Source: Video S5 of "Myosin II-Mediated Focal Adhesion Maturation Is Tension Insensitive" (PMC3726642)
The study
The authors film U2OS human osteosarcoma cells on fibronectin-coated polyacrylamide gels (shear modulus 2.8 kPa) containing fluorescent beads. They vary myosin II activity with the Rho-kinase inhibitor Y-27632 and measure focal adhesions, actin and the traction that cells exert on the gel.

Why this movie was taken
It belongs to the experiments that combine the inhibitor with over-expression of a protein involved in actin bundle formation. The cell is in 5 µM Y-27632 (added 1 hour before experiments) and over-expresses the actin cross-linker α-actinin, tagged with mApple. Three panels, left to right: α-actinin (grey); paxillin, a focal adhesion marker, tagged with GFP (grey); and a heatmap of traction stress magnitude, blue low to red high, colour bar labelled 40 to 200 Pa. Spinning-disk confocal, 60× objective. The printed clock (min:sec) runs from 00:00 to 50:00 over 51 frames, so about 1 min per frame. Scale bar 20 µm.

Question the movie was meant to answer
In a cell with inhibited Rho-kinase and extra α-actinin, how do focal adhesions behave over time, including their length and persistence, and what traction stress accompanies them?

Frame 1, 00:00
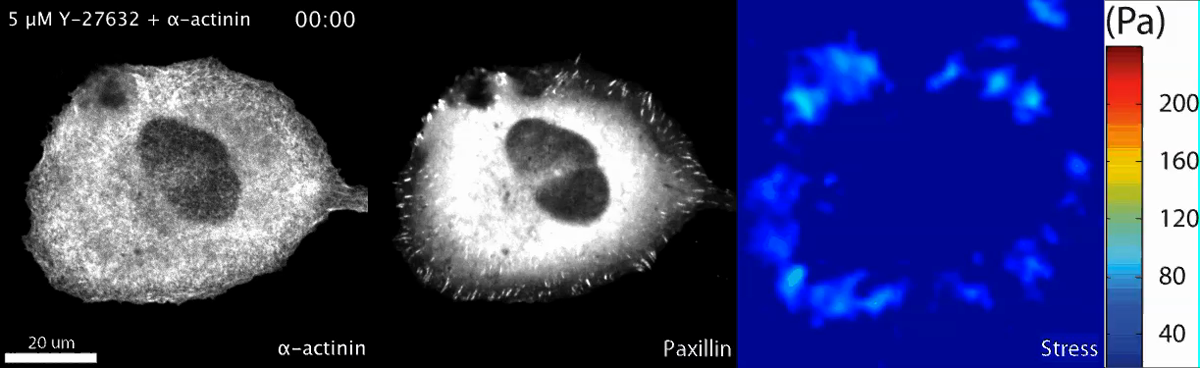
This U2OS cell grips its fibronectin-coated gel through focal adhesions, integrin-based plaques in which paxillin is an early scaffold. Normally, Rho-kinase keeps myosin II active; myosin pulls on actin bundles anchored at the adhesions, and the adhesions pass that pull to the gel. In other work, Y-27632 makes most adhesions disassemble (PMC5795008), and loss of α-actinin blocks adhesion elongation but not the formation of new ones (PMC11347286). So the experiment asks whether extra cross-linker can support adhesion growth and persistence when myosin-driven tension is low.

After more than an hour in Y-27632, the cell is well spread but weakly contractile. Traction sits in scattered patches near the periphery, mostly around 40–80 Pa and up to about 90 Pa, with almost none beneath the centre, as expected if force reaches the gel mainly through edge adhesions. Paxillin marks about a hundred short adhesions, mostly 1.5–2.5 µm long with a few above 3 µm, pointing inward around most of the margin; the broad central signal is probably mostly unbound paxillin in the thicker cell body. α-Actinin is mottled through the cytoplasm, with short streaks at the bright plaques flanking the dark rounded region and along the tail's edge, but no thick stress fibres. A narrow process, probably a tail that failed to retract, extends from one end. One frame cannot show how long any adhesion lasts.

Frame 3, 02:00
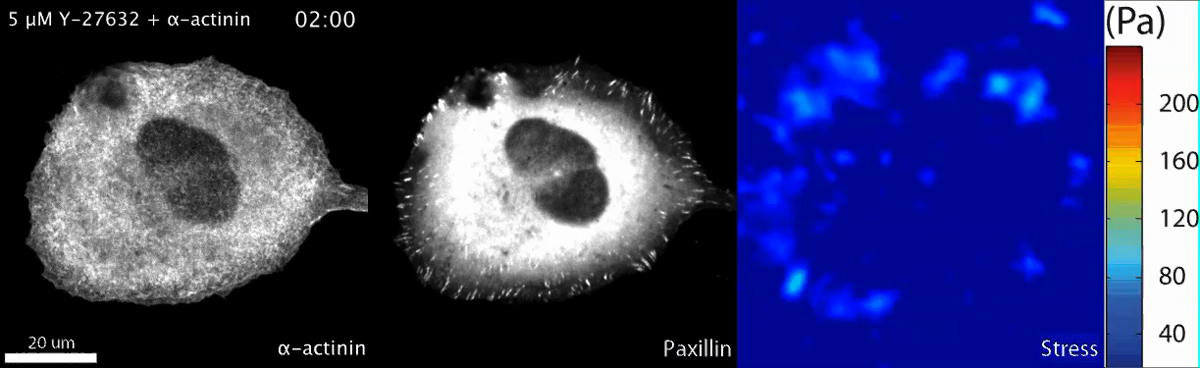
The cell holds its grip with little remodelling: over two minutes most paxillin-marked adhesions keep their place, length and inward orientation, and the margin and tail barely move. Persistence this brief says little, since even adhesions that later disassemble can last several minutes. No adhesion clearly elongates, and α-actinin stays mottled without gathering into thick bundles, so the extra cross-linker is not visibly building new anchored bundles on this timescale.

Traction remains low and peripheral. The most consistent spots, near 80–90 Pa, stay at one corner of the margin opposite the tail and on one flank nearer the tail, suggesting that residual myosin activity keeps loading the same adhesion groups. Weaker patches shrink or shift without matching changes in paxillin. Some of this is probably measurement noise: a compact spot above 100 Pa near the tail's base appears at 01:00 for a single map without a new plaque, and the faint spots under the centre at 02:00 were not there before, so they are not good evidence of new pulling. One patch on gel outside the cell, by contrast, recurs in every map so far. This cell does not produce it; an out-of-field neighbour or a fixed distortion of the gel could.

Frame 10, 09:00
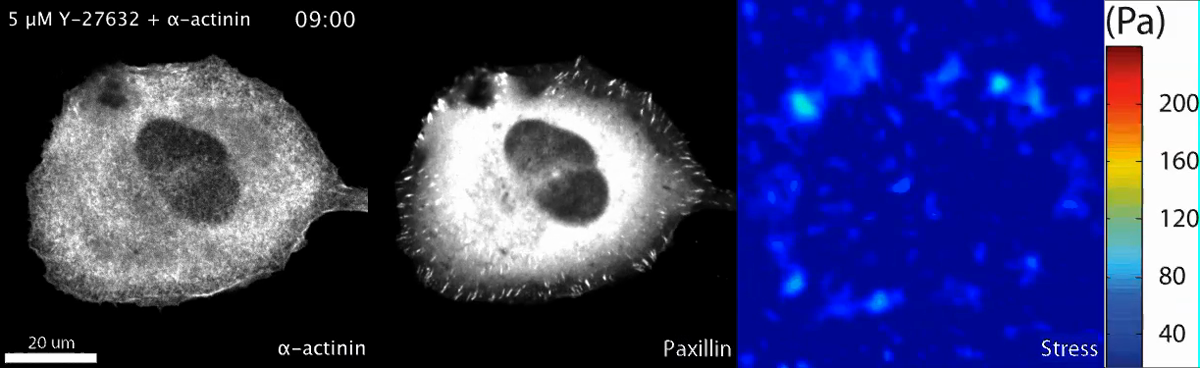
The cell keeps most of its adhesions in place for seven more minutes, so its grip outlasts a brief adhesion cycle even with Rho-kinase inhibited. Many paxillin plaques remain at the same marginal sites, still short and inward-pointing, with no clear lengthening. α-Actinin stays mottled without thick bundles. Extra cross-linking may be stabilising these adhesions at low tension, but this cell alone cannot separate that from residual myosin activity.

Pulling stays focused on a few edge sites. Besides the two noted earlier, a third, on the margin beside the dark rounded region, recovers from about 75 Pa at 02:00 to about 110 Pa at 04:00 and again at 07:00, and otherwise stays near 85–100 Pa. Nearby paxillin shows no matching jump, so load there probably varies through existing adhesions. The faint spots under the centre are most numerous at 09:00, but they change each minute and similar ones appear on bare gel, which supports measurement noise rather than new central pulling.

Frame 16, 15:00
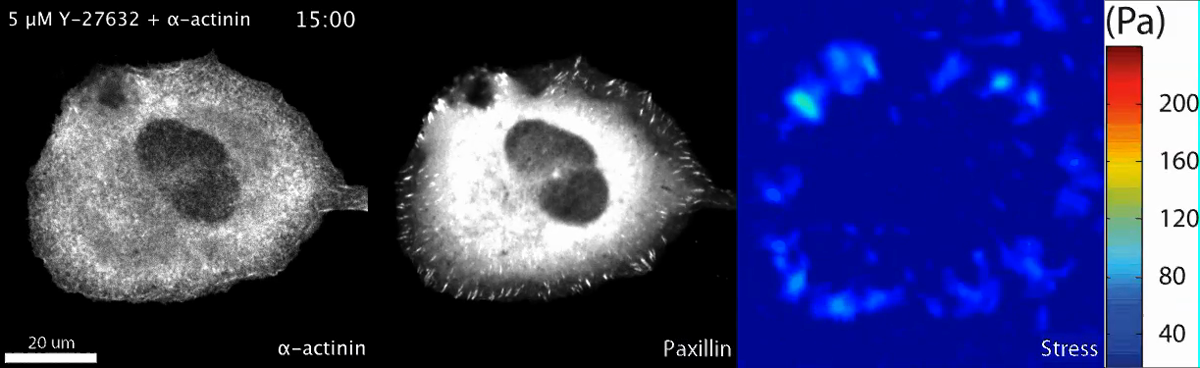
The cell keeps its grip, and its weak pull now stands out more clearly as a ring at the edge. Many paxillin plaques hold the same marginal sites through 15 minutes, still short and inward-pointing, with no clear elongation, while α-actinin remains mottled without thick bundles. One adhesion does grow: the plaque in the pointed tip on the flank between the dark rounded region and the tail has roughly doubled its paxillin since 00:00, thickening more than lengthening, under about 65–70 Pa. A thin α-actinin-rich rim on the margin opposite the dark region fades after about 12:00. It was probably a small ruffle or transient cortical actin, since no anchored bundle grows from it.

The site beside the dark region still carries about 95–100 Pa. On the margin across the cell from it, toward the tail, two traction patches strengthen to roughly 85 Pa around 12:00, then weaken or spread by 15:00 without matching paxillin growth. Residual contractility may be loading persistent adhesions unevenly, though some of this fluctuation is measurement noise. The faint central spots largely vanish by 12:00–13:00, further supporting noise rather than pulling beneath the centre.

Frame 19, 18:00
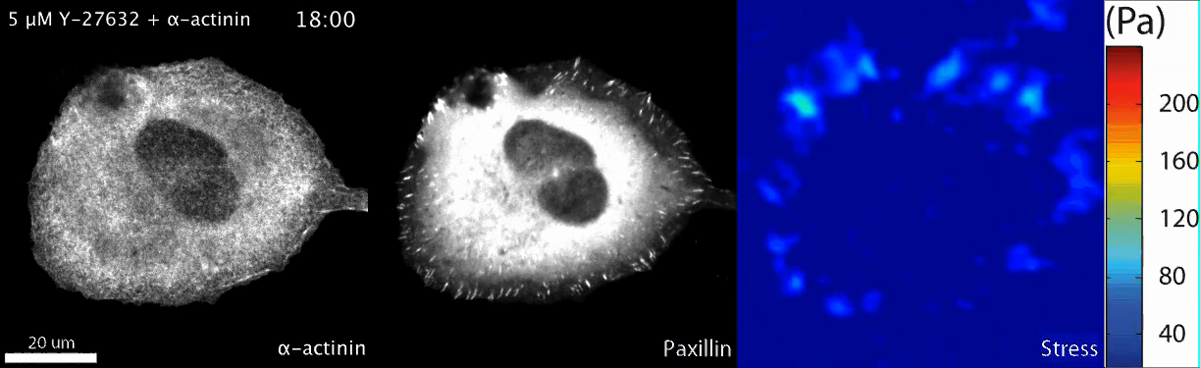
The cell's weak pull is becoming lopsided while its adhesions stay put. On the margin across from the dark rounded region, one of the two patches noted earlier fades almost to background by 18:00. Its neighbour nearer the tail recovers to about 70–75 Pa at 16:00–17:00, then declines to about 55 Pa. The site beside the dark region still carries roughly 100–105 Pa, and the flank between it and the tail remains loaded near 85 Pa. Faint central spots reappear at 17:00 along with spots on bare gel and mostly vanish a minute later, as expected of noise.

Paxillin plaques on the unloading margin neither disappear nor visibly shorten, so these short adhesions can outlast a local drop in traction, at least for a few minutes. Local actomyosin pull has probably slackened, or its coupling to the plaques has loosened. A thin α-actinin-rich rim is visible along part of this margin, perhaps another small ruffle or cortical actin, but no thick bundle grows inward from it.

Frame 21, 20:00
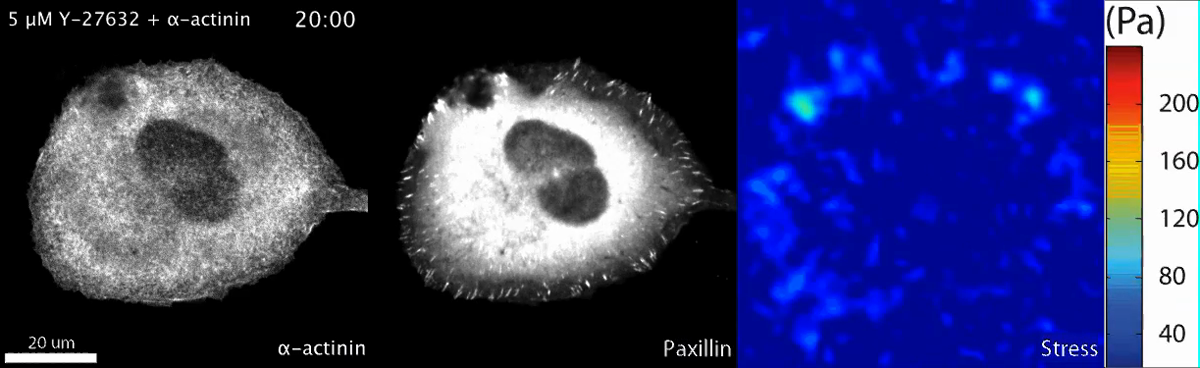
The cell leaves its adhesions essentially unchanged while one edge site briefly registers a stronger pull. Traction beside the dark rounded region jumps at 19:00 to roughly 150 Pa in a small core, then falls to about 110 Pa by 20:00. Nearby paxillin plaques neither lengthen nor multiply, and no α-actinin bundle appears behind them. A short burst of residual actomyosin pull through existing plaques could explain this, but the peak lasts one frame and coincides with a noisier map, so its height is uncertain. The flank nearer the tail dips to about 73 Pa at 19:00 and recovers to about 90 Pa.

Along the margin opposite the tail, weak traction broadens by 20:00. Some pulling there may be real, since patches were already present at 18:00, but the signal spills onto bare gel while faint spots increase both there and beneath the centre. Much of the broadening is therefore probably measurement noise, not recruitment of more adhesions into pulling.

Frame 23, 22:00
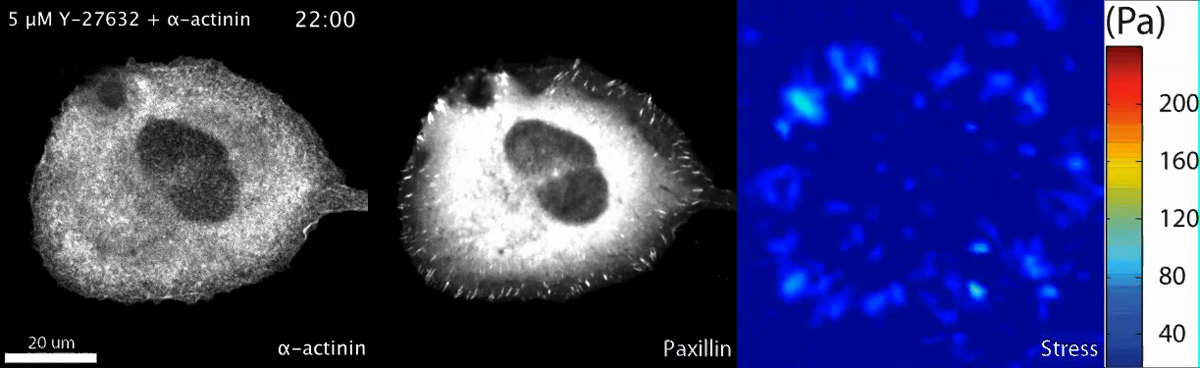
The cell keeps the same grip while its weak pull settles back onto the edge. The broad traction opposite the tail contracts into discrete marginal patches by 21:00, and most faint central spots clear with it, which supports reading much of that spread as noise. The corner patch on that side holds near 70–80 Pa and the site beside the dark region near 90–100 Pa, while the flank nearer the tail weakens. Paxillin plaques stay in place without lengthening, so residual actomyosin is probably still loading existing adhesions unevenly.

Two compact spots, up to roughly 100–120 Pa, appear at 22:00 across from the dark region, one near the margin and one several micrometres inside. With no new paxillin plaque and only one frame of evidence, they could be noise.

α-Actinin brightens along a thin edge at the tail's base. This is probably a small ruffle or cortical actin, as no thick bundle extends inward from it.

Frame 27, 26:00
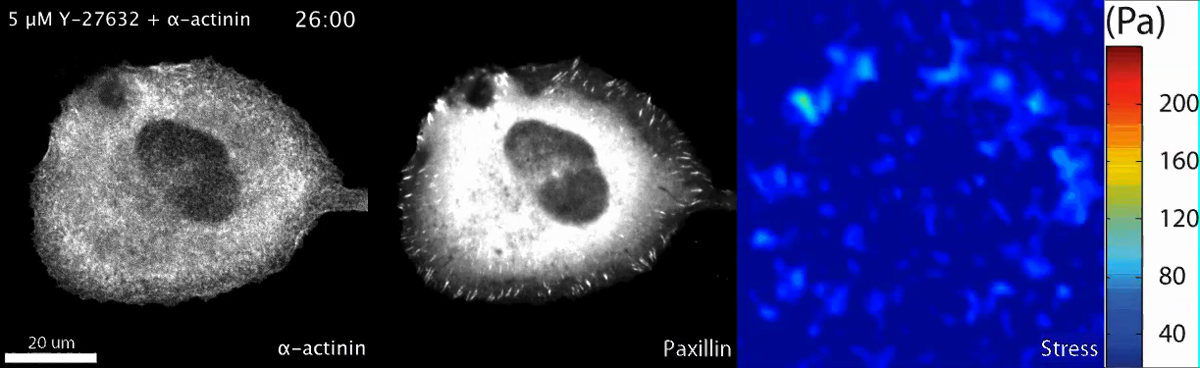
The cell's weak pull shifts toward the base of the tail, and the adhesions there begin to respond. Traction on that margin, only faint patches at 22:00, builds over four minutes into a nearly continuous band of roughly 60–75 Pa. Because the rise recurs at the same place in successive maps, it is more credible than the single-frame spots. Paxillin plaques already line this edge; one of them brightens and starts to extend inward by a few tenths of a micrometre, while the rest hold their length. Residual actomyosin is probably loading existing adhesions more strongly. The last map is noisier, with more faint central spots, so the band's full extent is uncertain.

The site beside the dark region peaks near 130 Pa at 23:00 and mostly stays the strongest, while the corner opposite the tail weakens after 23:00. The two compact spots of 22:00 are gone a minute later, supporting noise.

The α-actinin-rich edge at the tail's base fades without leaving a bundle, as expected of a transient ruffle or cortical actin.

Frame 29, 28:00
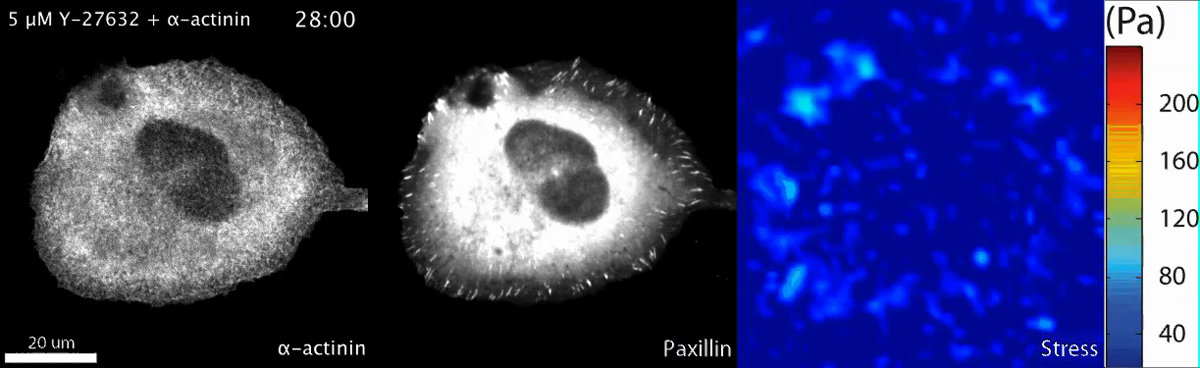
The cell's pull at the tail's base eases slightly while the margin opposite strengthens, without remodelling its grip. The traction band at the tail's base thins into fainter patches, from about 72 to 65 Pa, at 27:00–28:00. Meanwhile two patches opposite the tail, one at the corner and one farther along the margin toward the dark region, strengthen over the same maps to about 80 Pa. These are the noisiest maps so far, with many faint spots under the centre and on bare gel, so only the recurrence at established sites makes the shift credible, and the small drop at the tail's base could be noise.

Short paxillin plaques persist at both ends without visibly lengthening where traction rises or disappearing where it falls. Residual actomyosin is probably redistributing tension among existing adhesions. The site beside the dark region eases to roughly 95 Pa, and a thin α-actinin-rich rim near it fades by 28:00 without leaving a thick bundle, so cross-linking there remains transient.

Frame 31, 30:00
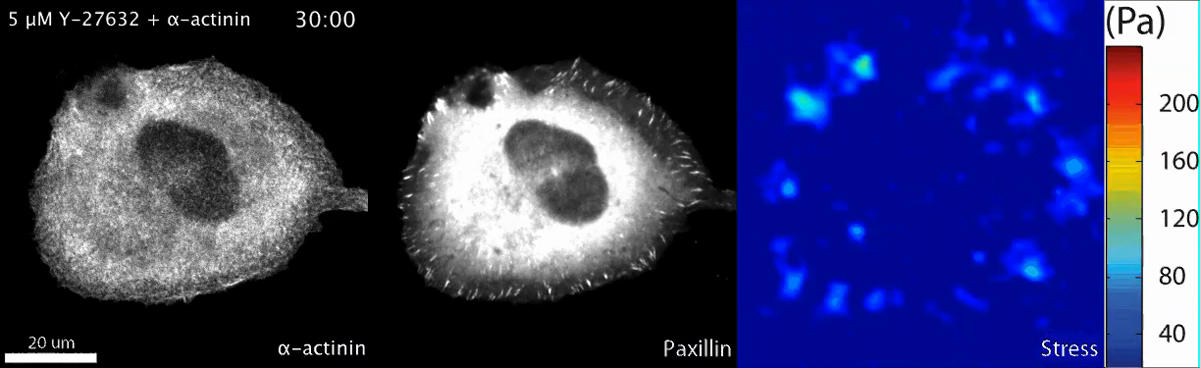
The cell's weak pull resolves into separate patches around its edge, while the adhesions beneath them begin to diverge. Most of the faint central traction clears by 29:00 and stays low, so the loss of background is probably mainly reduced measurement noise; one compact spot well inside the cell at 30:00 has no distinct paxillin plaque to explain it.

The corner patch opposite the tail weakens, and traction near the tail's base returns to roughly 75–80 Pa. Two patches flanking the dark rounded region remain strongest, at about 100 Pa, with one reaching roughly 115 Pa at 30:00. They lie near some of the brightest paxillin plaques, which have extended inward by about half a micrometre since 00:00, too slowly to see from one minute to the next. A tail-base plaque has grown to about 3.5 µm. In contrast, the edge plaques on the flank between the dark region and the tail have lost about a third of their paxillin since 00:00. Sustained residual pull may favour slow growth at some sites while others turn over.

A thin α-actinin-rich rim appears on the margin across from the dark region. It is probably cortical actin or a small ruffle, with no thick bundle extending inward.

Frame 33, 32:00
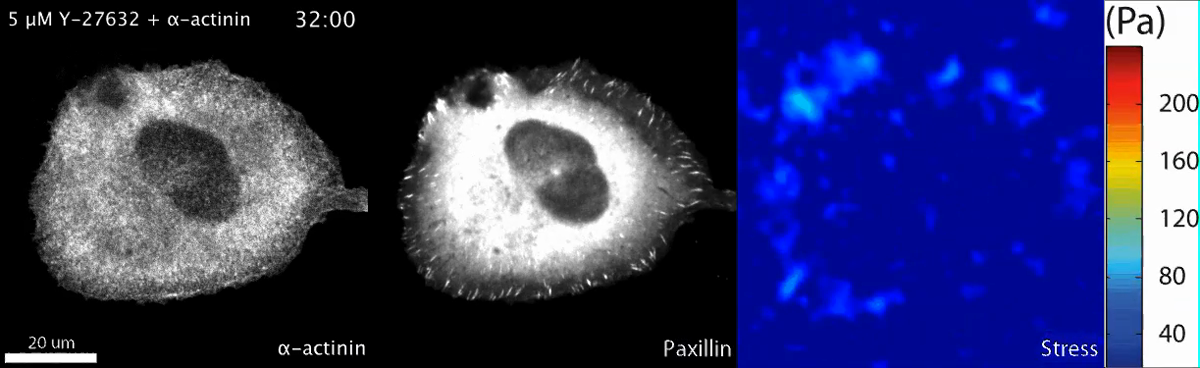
The cell relaxes its pull at the tail end while keeping its adhesions. Traction at the tail's base drops from about 80 Pa to roughly 50–60 Pa by 31:00 and stays low, and the neighbouring patch on the margin across from the dark rounded region fades almost to background by 32:00. Paxillin plaques along both margins neither vanish nor visibly shorten, again showing that they outlast local unloading. Residual actomyosin there has probably slackened. Because inward pulls must balance across the cell, some force likely remains below what the map resolves, or in the tail, which leaves the field.

Beside the dark region, one patch falls from its 110–120 Pa peak to about 70–80 Pa and broadens, while its neighbour holds near 90 Pa. The inner spot of 30:00 is gone a minute later, supporting noise. The α-actinin-rich rim shortens and dims without leaving a thick bundle, so cross-linking there stays transient.

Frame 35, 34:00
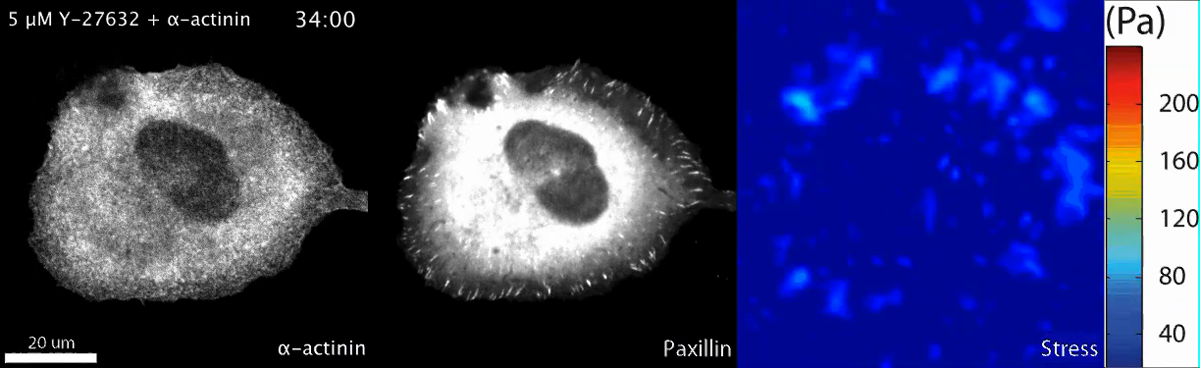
The cell shifts its weak pull back toward the tail end, on adhesions that stay put. Traction at the tail's base rises from about 50–60 Pa to a compact peak near 75 Pa at 33:00, then spreads into a broader band of roughly 60–70 Pa. The neighbouring flank toward the dark rounded region broadens too. Meanwhile, patches along the margin opposite the tail mostly fade by 34:00, and one of the two beside the dark region shrinks while the other holds near 90–100 Pa. More spots flicker under the centre and on bare gel at 34:00, so the band's width is uncertain, but its rise begins in the cleaner 33:00 map.

Paxillin plaques neither lengthen at the reloaded end nor vanish at the unloading one, so the relaxation noted at 32:00 was brief and reversible. Residual actomyosin is probably re-tensioning established adhesions. The thin α-actinin-rich rim across from the dark region is gone by 33:00, leaving no thick bundle.

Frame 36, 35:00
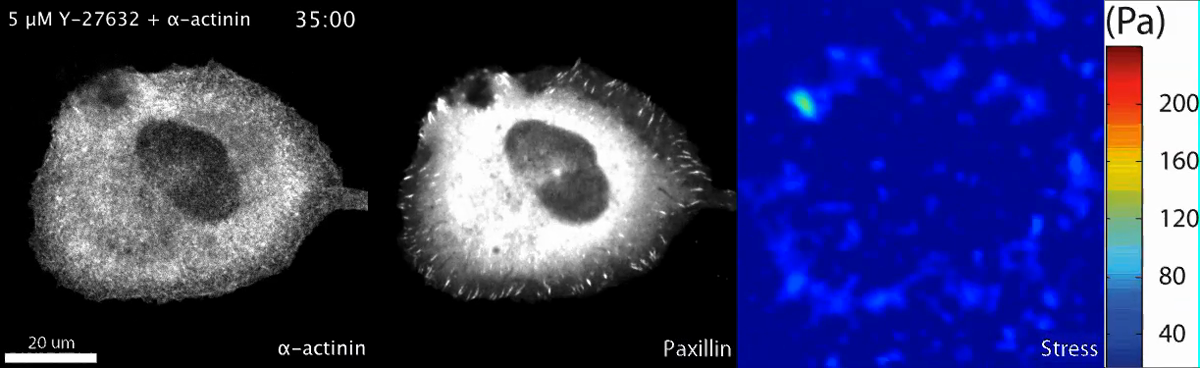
The cell briefly concentrates its pull at one long-lived edge site while tension slackens elsewhere, and its grip stays the same. Beside the dark rounded region, traction rises within a minute from about 90–100 Pa to a compact core near 120–130 Pa. Over the same minute, the patches on the flank toward the tail dim and the band at the tail's base narrows and breaks up, so the reloading noted at 34:00 was also short-lived.

Paxillin plaques at the strengthened site neither lengthen nor multiply, and no α-actinin bundle forms behind them. Residual actomyosin is probably tugging harder on existing adhesions, much as suggested for 19:00. That peak was also a single frame, so this one's height needs the next map to confirm it.

Weak traction spreads along the corner opposite the tail and the margin across from the dark region. It could partly balance the stronger pull, but faint spots on bare gel suggest that noise contributes.

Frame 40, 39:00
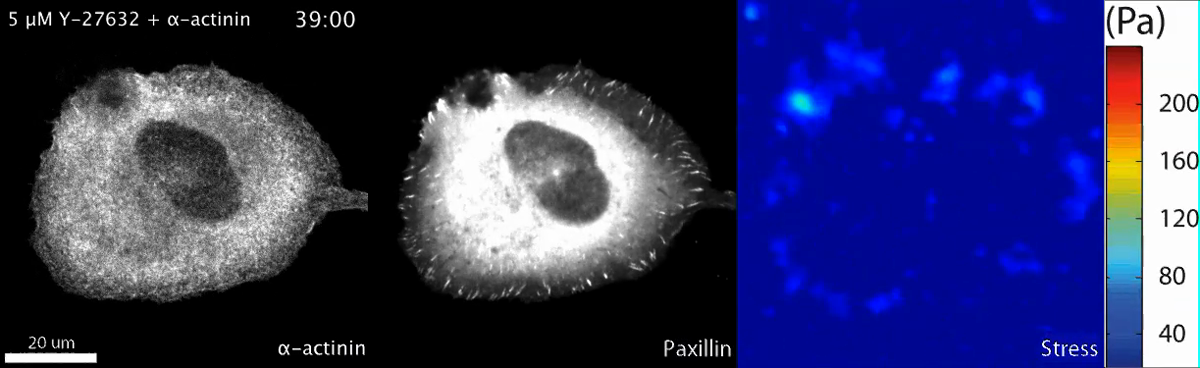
The cell starts to give up its grip along the flank between the dark rounded region and the tail, while its strongest anchor keeps pulling. The plaque in the pointed tip of that flank loses more than half of its paxillin between 35:00 and 39:00, and the neighbouring edge plaques dim by about a third, while plaques a few micrometres further in stay bright. Traction on this flank has settled near 60 Pa, well below its earlier 80–90 Pa. Falling load may be releasing these outer adhesions, or their disassembly may be what removes the load; the order is not resolved.

Beside the dark region, the 35:00 peak drops to about 80 Pa within a minute and then recovers to roughly 115 Pa at 37:00–38:00. Most central spots vanish by 36:00, leaving a clear peripheral ring. The tail's base rises to about 85 Pa and stays near 75–80 Pa until 38:00, before weakening. The corner opposite the tail fluctuates, reaching about 80 Pa at 38:00, then fades along with the margin across from the dark region.

Elsewhere most plaques hold through these swings, many now in place for 39 minutes, and α-actinin builds no thick bundles. Residual actomyosin is probably still re-tensioning the established adhesions.

